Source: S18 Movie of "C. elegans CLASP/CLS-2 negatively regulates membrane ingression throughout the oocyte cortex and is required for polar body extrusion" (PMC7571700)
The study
The authors film live C. elegans oocytes during meiosis I, in controls and in animals lacking one of three proteins needed for normal spindle assembly (CLS-2, KLP-18 or MEI-1), to relate the spindle to the contractile ring that pinches off the polar body.

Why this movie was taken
It is one of two example movies of an oocyte after RNAi feeding against mei-1, which encodes a subunit of the microtubule-severing complex katanin. The oocyte was cut out of the worm (ex utero). Green is NMY-2::GFP, non-muscle myosin II; magenta is mCherry::H2B, histone on chromosomes. Left panel: both channels; right panel: green alone. Spinning disk z-stacks (1 µm steps, every 10 s) were projected in 3D and rotated with the aim of looking down on the contractile ring. 25 frames, so about 4 min if none were dropped; no clock or scale bar is visible in the frames supplied.

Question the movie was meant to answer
How is myosin arranged relative to the chromosomes, and how does that arrangement change over time, when MEI-1 is depleted?

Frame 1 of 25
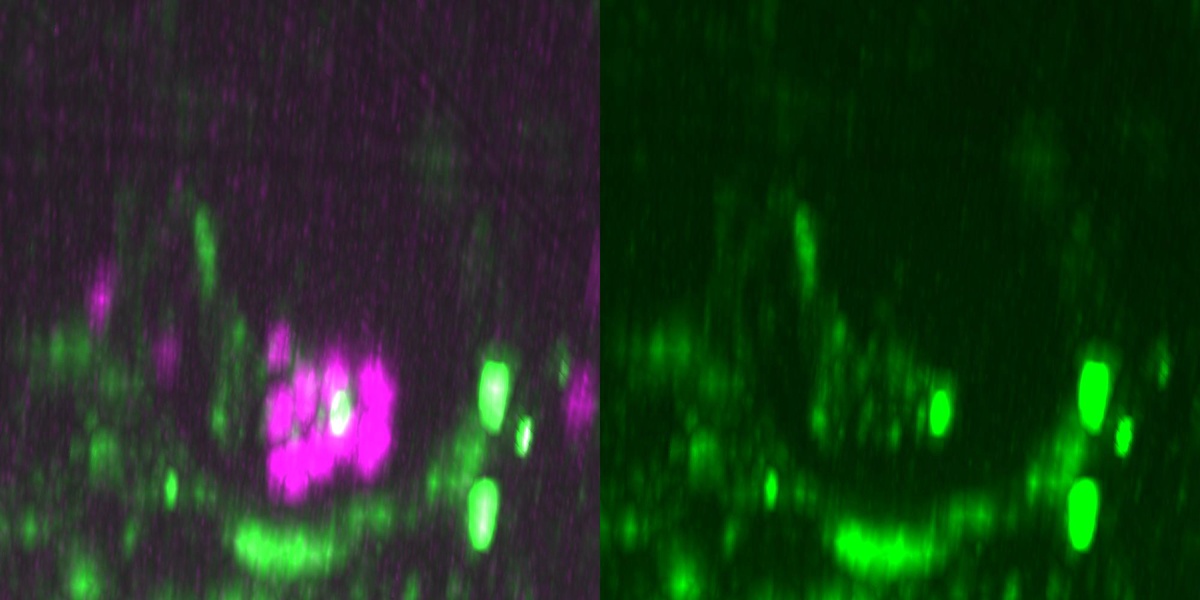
This is the cortex of a C. elegans oocyte during meiosis I, a division meant to discard half of the homologous chromosomes into a tiny polar body. Normally a small, centrosome-free bipolar spindle sits against the cortex. Actomyosin assembles there as a ring around the outer spindle pole, and its constriction, together with cortical ingression, pinches off one chromosome set. Katanin, which contains MEI-1, severs microtubules. In other studies its loss leaves spindles without organised poles, often poorly positioned and unable to segregate chromosomes in order. The experiment asks whether myosin can still form and close a ring around such a spindle.

Here the chromosomes, marked by H2B, form one crowded cluster of separate and merged bodies, with no two sets pulled apart. NMY-2 forms an uneven, broken arc around them: a thick patch along one side, weaker foci on the flanks and little myosin opposite, with a myosin-poor gap between arc and chromosomes. I read this as a partial or early ring, though the tilted projection could hide part of it. Small foci overlap the cluster, at a depth I cannot judge. The few very bright ovals, some also showing in the histone channel, may be aggregates or autofluorescent granules rather than contractile myosin.

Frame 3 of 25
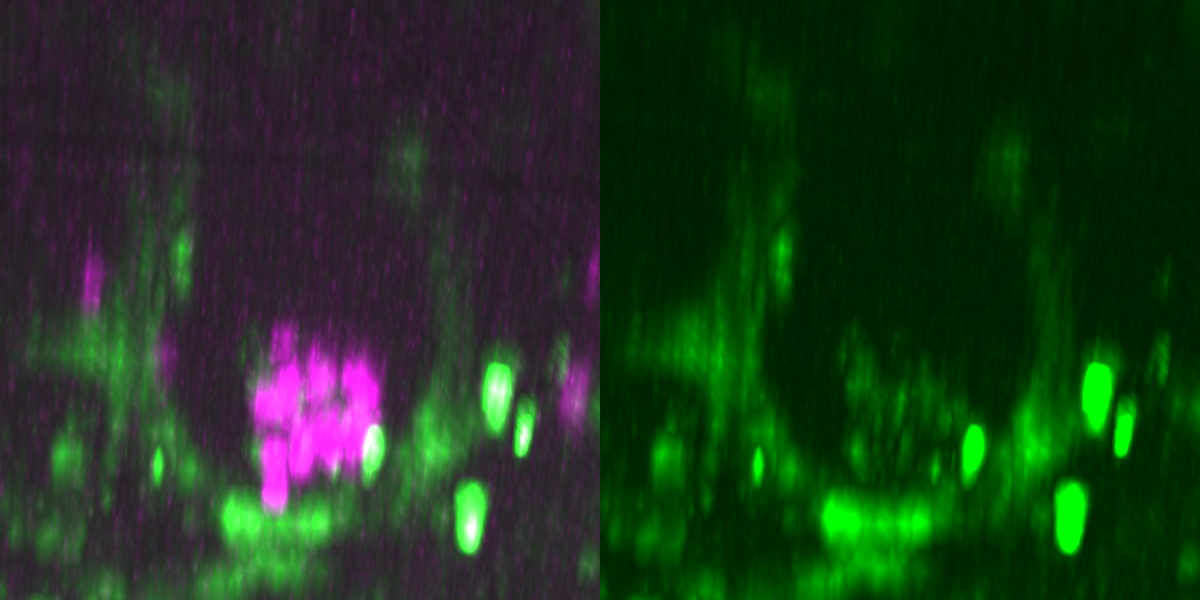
Myosin is being gathered into a more continuous contractile band within about 20 s, so the cortex can begin organising a ring despite MEI-1 depletion. The scattered NMY-2 foci on both flanks have filled into diffuse bands that join the thick patch in a U around a myosin-poor interior. The far side remains faint, so closure of the ring is not shown.

The thick patch first broadened toward the chromosomes, then sharpened into a band closer to them, leaving fainter myosin behind. New recruitment along its inner edge, probably driven by local RhoA activity, and inward cortical flow could both produce this. The gap there has nearly closed, partly because one chromosome body now projects toward the band. The chromosomes are still a single, unseparated cluster, lying off-centre against this myosin-rich side.

The bright oval over the cluster slid to its edge, supporting a separate granule rather than ring myosin.

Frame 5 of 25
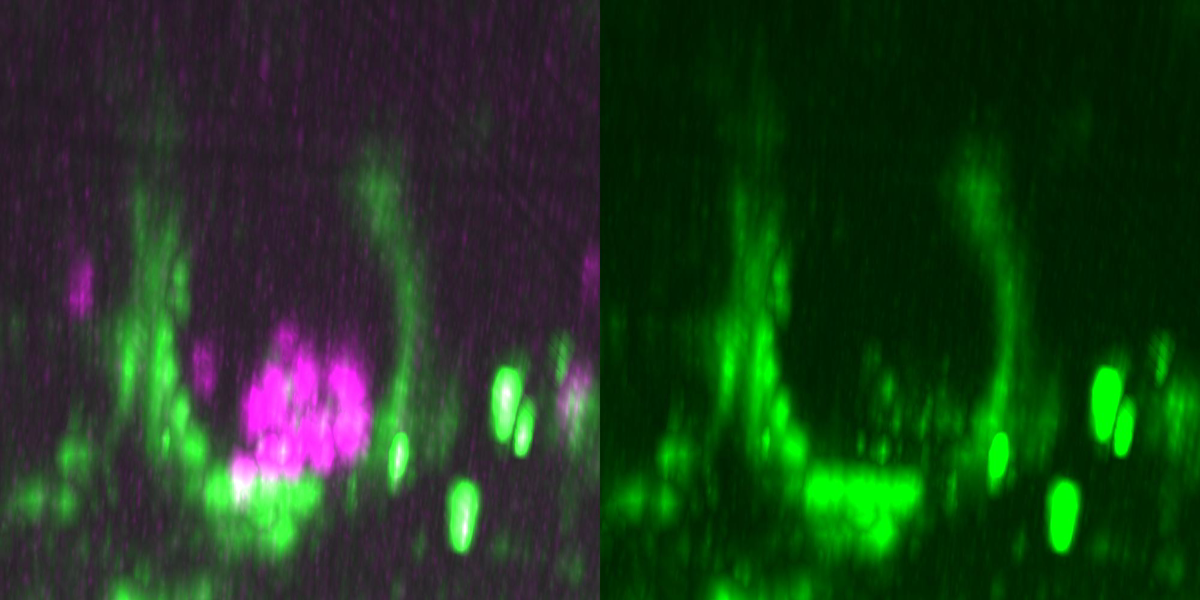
The contractile band is now compacting and beginning to draw in, as though loosely recruited myosin were being bundled into a load-bearing structure. The diffuse NMY-2 on both flanks has condensed, into bright beaded strands on one side and a narrow curved band on the other. That narrow band has moved toward the chromosomes, and the bright oval beside it travelled about as far, while granules farther out did not follow. The movement is therefore local, as expected if cortical flow carries cytoplasm along with the band, and drift of the whole oocyte is unlikely to explain it. The opposite flank barely moved inward, making the narrowing lopsided.

Motor-driven sliding of actin, with cortical flow, probably concentrates the myosin, though continued recruitment may add to it. The basal patch of the U also strengthened and now overlaps the chromosome edge; whether they touch in depth is unclear. Myosin remains weak between this patch and the narrow flank, and the far side is still open, so tightening is starting before a complete ring is visible. The chromosomes remain one unseparated cluster, close to the myosin rather than centred within it.

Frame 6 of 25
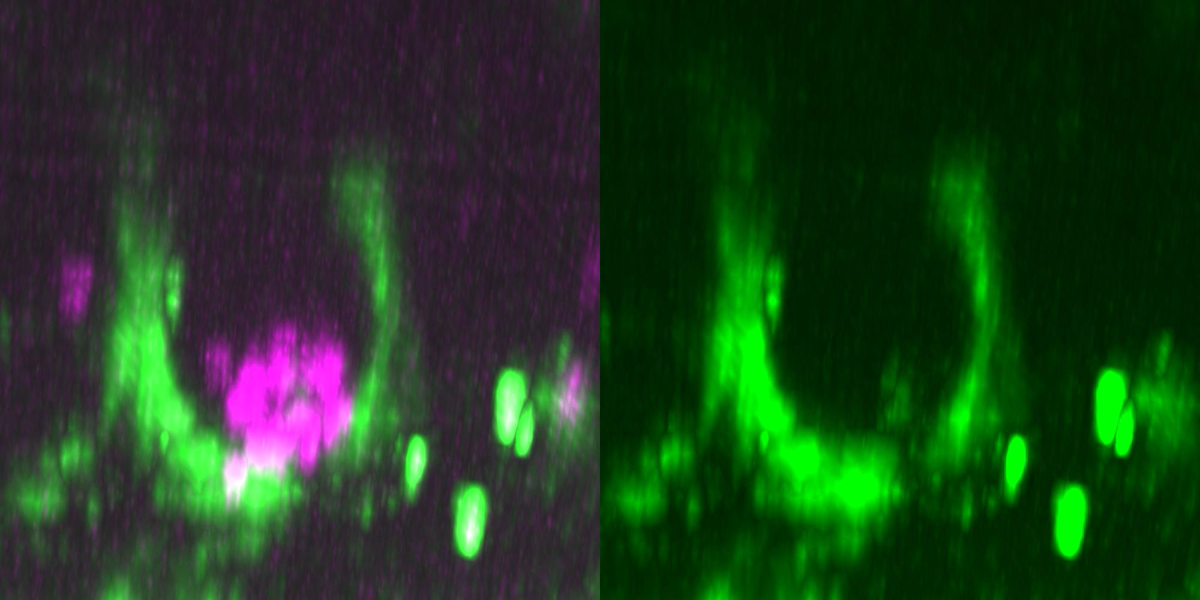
The contractile band is becoming continuous while it tightens. On the thick flank, the separate NMY-2 beads have merged into one broad, bright band that runs unbroken into the basal patch, as expected if neighbouring actomyosin bundles are crosslinking while more myosin arrives. The narrow flank has brightened near its base, but the stretch between it and the basal patch is still weak and the far side is open.

The opening narrowed by roughly a tenth in 10 s along most of its length. Nearly all of that came from the narrow flank, which moved again toward the chromosomes, while the thick flank's inner edge hardly moved. The chromosome cluster shifted the same way as the narrow flank, but outlying granules did not follow and some moved slightly the other way, so drift of the oocyte cannot explain it. Lopsided contraction, with flow carrying the chromosomes toward the thick flank, is the likelier reading.

The chromosome bodies look more merged, and a small outlying histone body now lies closer to the cluster. Nothing has segregated.

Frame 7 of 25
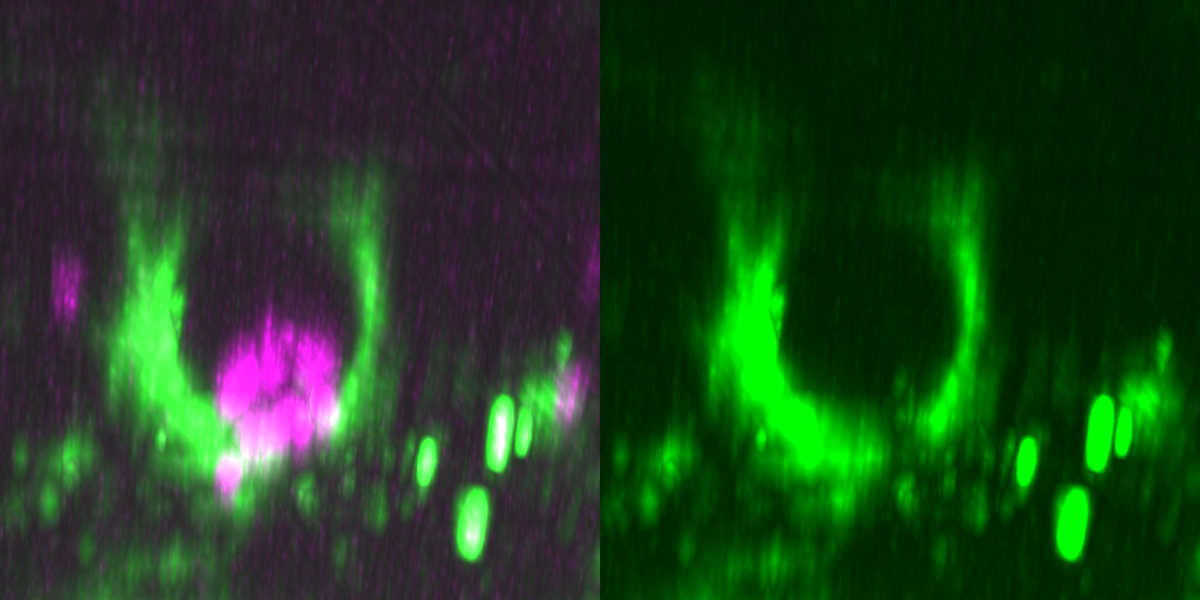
The ring keeps constricting, and both flanks now take part. The narrow flank moves inward again, by the larger amount, the thick flank's inner edge advances to meet it over most of its length, and the basal myosin shifts inward too, while nearby granules stay put or move slightly away. Opposed movement like this fits actomyosin tension within the ring better than drift or tilt. The opening again narrows by roughly a tenth in 10 s.

Constriction comes with compaction. The base of the narrow flank condenses from diffuse NMY-2 into a bright end curving toward the basal patch, partly narrowing the gap. That gap remains weak, and the patch has dimmed beside it as the brightest myosin shifts toward the thick flank, probably by flow or turnover. A faint haze on the far side may be early closure.

The myosin overlaps more of the cluster's basal edge, and one histone body now projects beyond the band's outer side. Depth is uncertain, so this may be overlap rather than chromosomes crossing the ring. No segregation is visible.

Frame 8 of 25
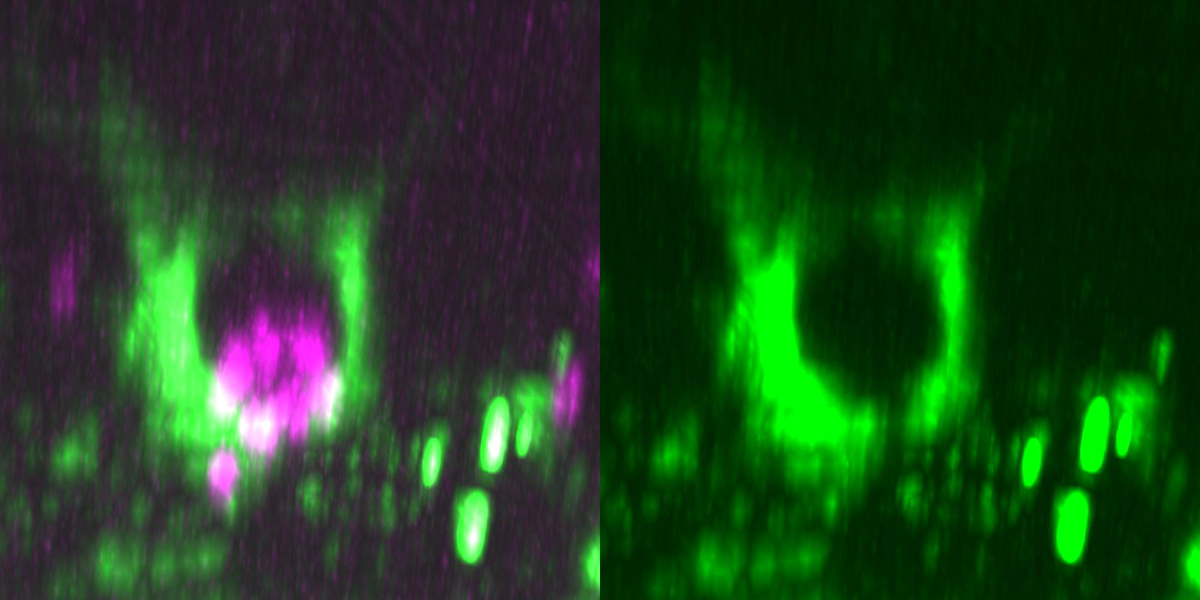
The ring keeps constricting, and quickly: its opening has narrowed by roughly a fifth in about 10 s. As in the last interval both flanks advance toward each other while nearby granules barely move, so constriction is sustained rather than a brief twitch.

NMY-2 concentrates as the perimeter shrinks. The thick flank has fused into a dense, smooth-edged band with dimmer strands left outside it, and the narrow flank has thickened and brightened. Compaction of existing myosin and fresh recruitment could both contribute. A weak bridge is becoming clearer on the far side, supporting early closure there and making the opening rounder, but the basal gap persists. The ring therefore seems able to tighten while its myosin is still discontinuous, perhaps because actin spans the weak stretches.

One histone body has come away from the chromosome cluster. It had projected past the basal band while still touching the cluster; now a histone-poor gap separates them. The body barely moved, so it was mostly the cluster that shifted away, toward the far side of the ring. It was probably left behind as the rest was carried along, though its depth is uncertain. The remaining cluster nearly spans the lower opening, overlaps myosin at both edges and has not separated into two sets.

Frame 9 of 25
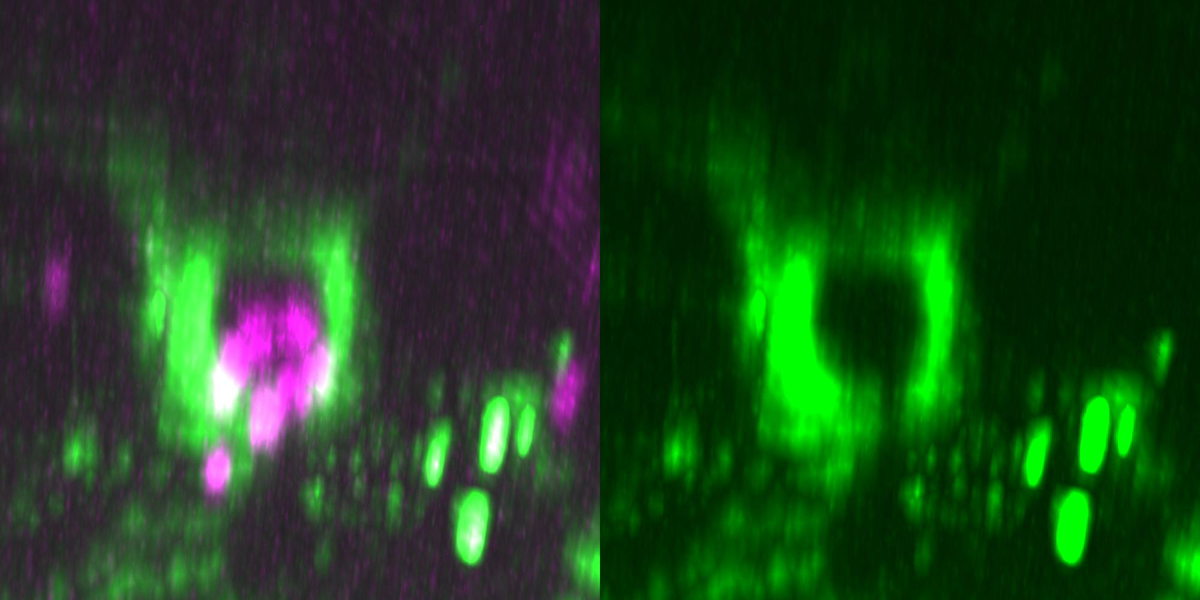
The ring is still constricting, by roughly a quarter in width this time, and it is now closing on its far side as well. The faint NMY-2 bridge there has become a continuous, though dim, band joining both flanks and has moved toward the chromosomes, so the ring is shrinking from several sides. The narrow flank has brightened into one unbroken strand, while the thick flank has tightened and left a separate strand outside, consistent with bundling of myosin under tension.

The basal side goes the other way: the inner end of its patch has dimmed and the gap persists. Chromosome bodies occupy this region, with one projecting through it and the outlying body still beyond. They might locally hinder myosin assembly, but turnover or flow toward the thick flank could also explain the loss.

The chromosome cluster now fills most of the opening, mainly because the ring has shrunk around it. Its bodies are rearranged around a histone-poor centre, but no two sets have separated.

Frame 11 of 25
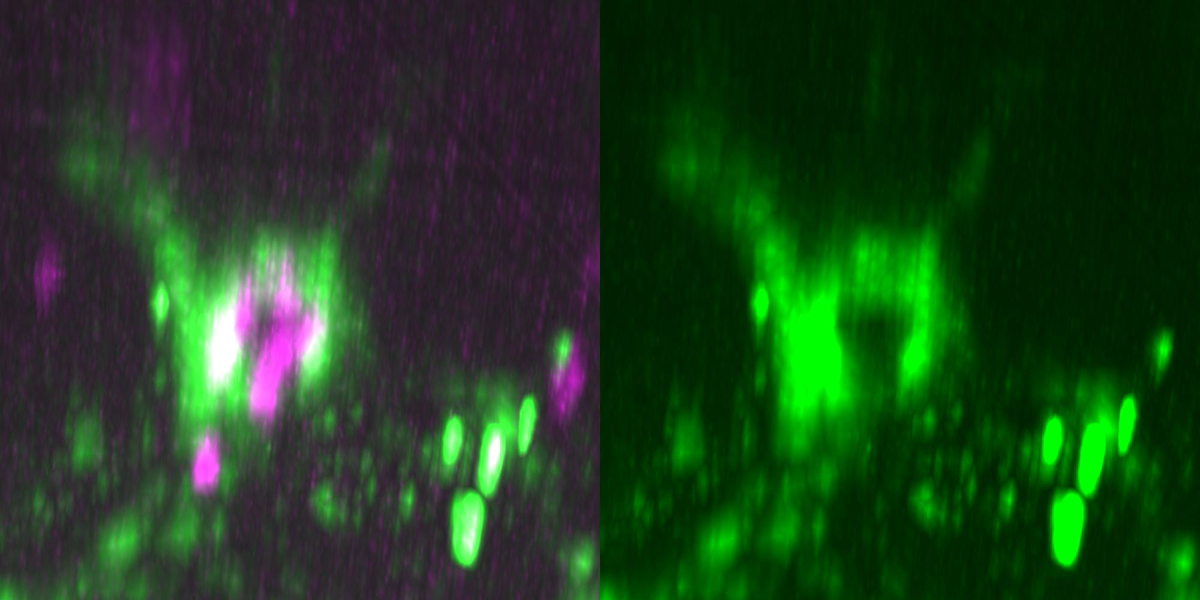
The ring keeps constricting, losing about 40% of its opening's width in 20 s, and the far side now takes a full part. The dim NMY-2 bridge there has brightened and thickened into a broad band whose inner edge advanced, through recruitment, flow or a furrow wall seen obliquely. The thick flank has shortened into a dense block, whereas the narrow flank brightened briefly, then dimmed except at its basal end, so myosin is being redistributed rather than rising evenly. Only faint haze crosses the basal gap.

Myosin-bearing arms now splay outward from both far corners. They could be cortex or cables drawn taut by the ring, or folds of ingressing cortex.

The chromosome cluster is moving too: it travelled roughly a fifth of its own length toward the far band, meeting it as it advanced, while granules and the outlying histone body hardly moved along that direction. The cluster is perhaps being carried with the ring as the cortex folds, partly in depth. It is about as wide as before and now exceeds the opening, overlapping both flanks and projecting through the basal gap. Chromosomes may therefore span the ring or lie at another depth; this view cannot distinguish these. No two sets have separated.

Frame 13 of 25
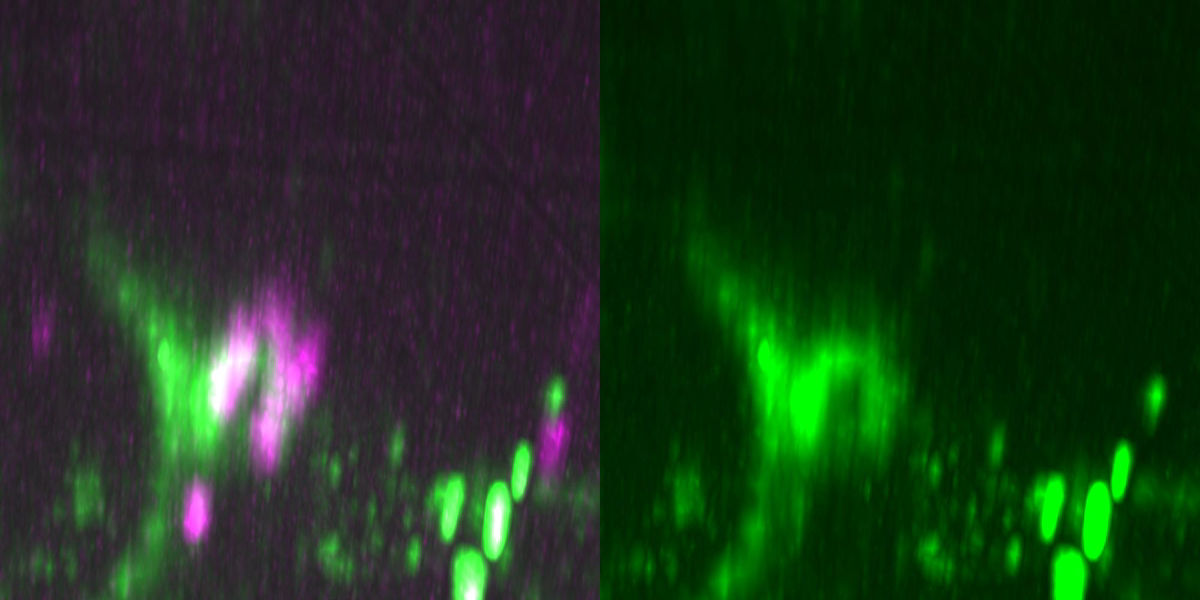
The ring is now reduced to a narrow slit, having lost another 40% or so of its width in 20 s, but its closure has become one-sided. The far-side NMY-2 band condensed from a broad sheet into a thin arch, and the narrow flank swept inward, while the thick flank's inner edge barely advanced. The basal gap remains only hazily bridged. Granules, chromosomes and ring all shifted together toward the basal side, so that part is drift of the oocyte.

NMY-2 has dimmed, most clearly in the narrow flank. Myosin may be leaving the ring as it shrinks, as in other contractile rings, although movement in depth could also dim it. The diffuse basal myosin has gathered into a cable that meets the far arm at the thick flank, a V that probably marks cortex folding in toward the ring.

The chromosome cluster, still one arched mass, did not follow the narrow flank and now extends past its outer side. The ring is therefore closing across or at another depth from chromosomes, with no segregation visible.

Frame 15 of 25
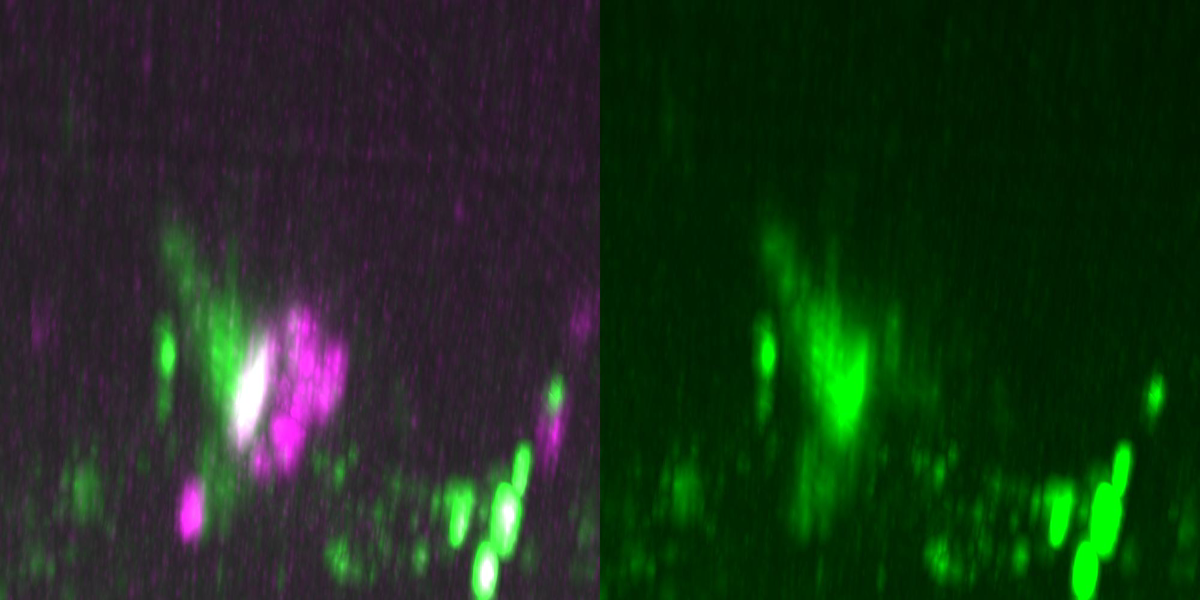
The ring no longer has a visible opening, and half of it was lost by fading rather than by meeting the other half. The narrow flank's NMY-2 first became a weak, detached strand and then almost vanished in place, along with the far-side arch. This strengthens the earlier suggestion that myosin was leaving that side, although movement in depth could still hide it. The thick flank instead compacted into one dense wedge, so this view cannot show whether the ring closed fully or partly came apart.

The wedge's outer side and both its arms drew in toward the chromosomes, leaving behind a bright granule that stayed put. The arms also shortened and dimmed, as expected if cortex is being drawn in toward the remaining contractile focus.

The chromosome cluster shifted away from the granule as well. The histone-poor slit inside the earlier arch has narrowed to a thin cleft, with one elongated body, overlapping the myosin focus, on one side and the remaining mass on the other. Closing of the arch as the ring squeezed in could bring the two arms together like this, and rotation could add to it. An uneven division of chromosomes at the ring is possible but not shown.

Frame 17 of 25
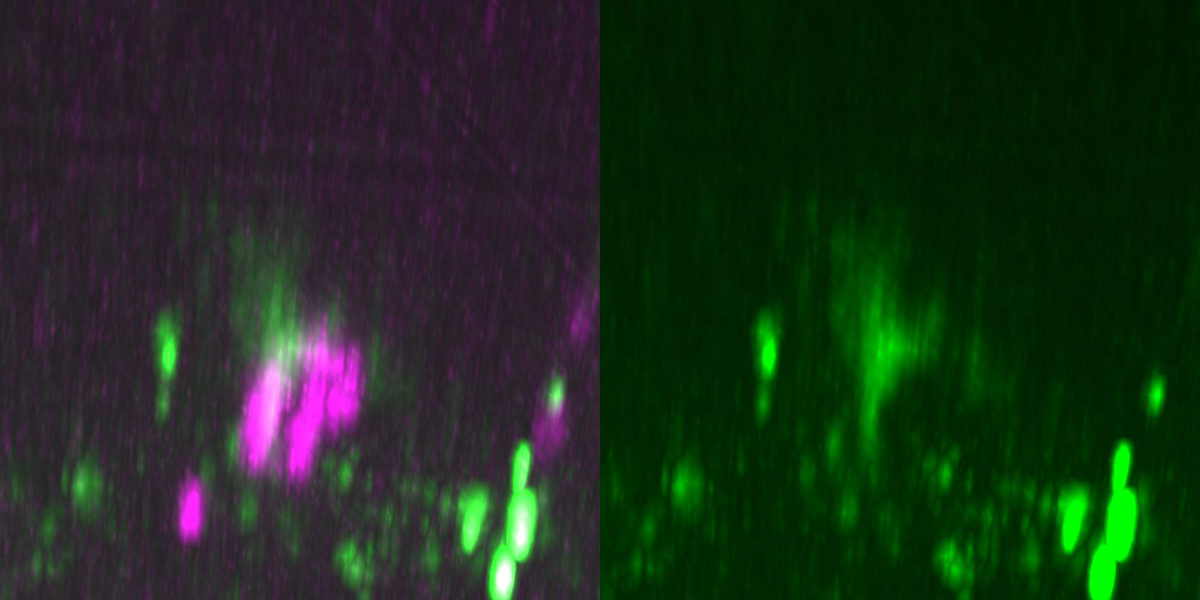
The contractile apparatus is now disassembling as its last remnants come together and begin to part. NMY-2 around the chromosomes fell by about 40% in 20 s, with the wedge losing its brightest signal in the first 10 s, while nearby granules stayed bright, so bleaching is an unlikely cause. This differs from two control oocytes filmed the same way, where a bright myosin focus remains between two separated chromosome sets after the opening closes. Early myosin loss therefore suggests the ring is failing to stabilise, though the structure could also be sinking or turning in depth. The arms faded too, the basal one breaking into sparse foci, so the cortex is probably less tensed.

The wedge shifted toward the faint far-side strand until the two joined, leaving a small branched focus. Part of that side therefore persisted and met the thick flank, but a weak patch has since separated beyond the focus, so full closure is unproven.

The histone-poor cleft has lengthened and now lies between two roughly parallel chromosome masses, still joined at the far end beside the myosin focus. Myosin has also moved off much of the elongated body. The cluster may be turning to expose an existing gap; separation into polar body and oocyte is not shown.

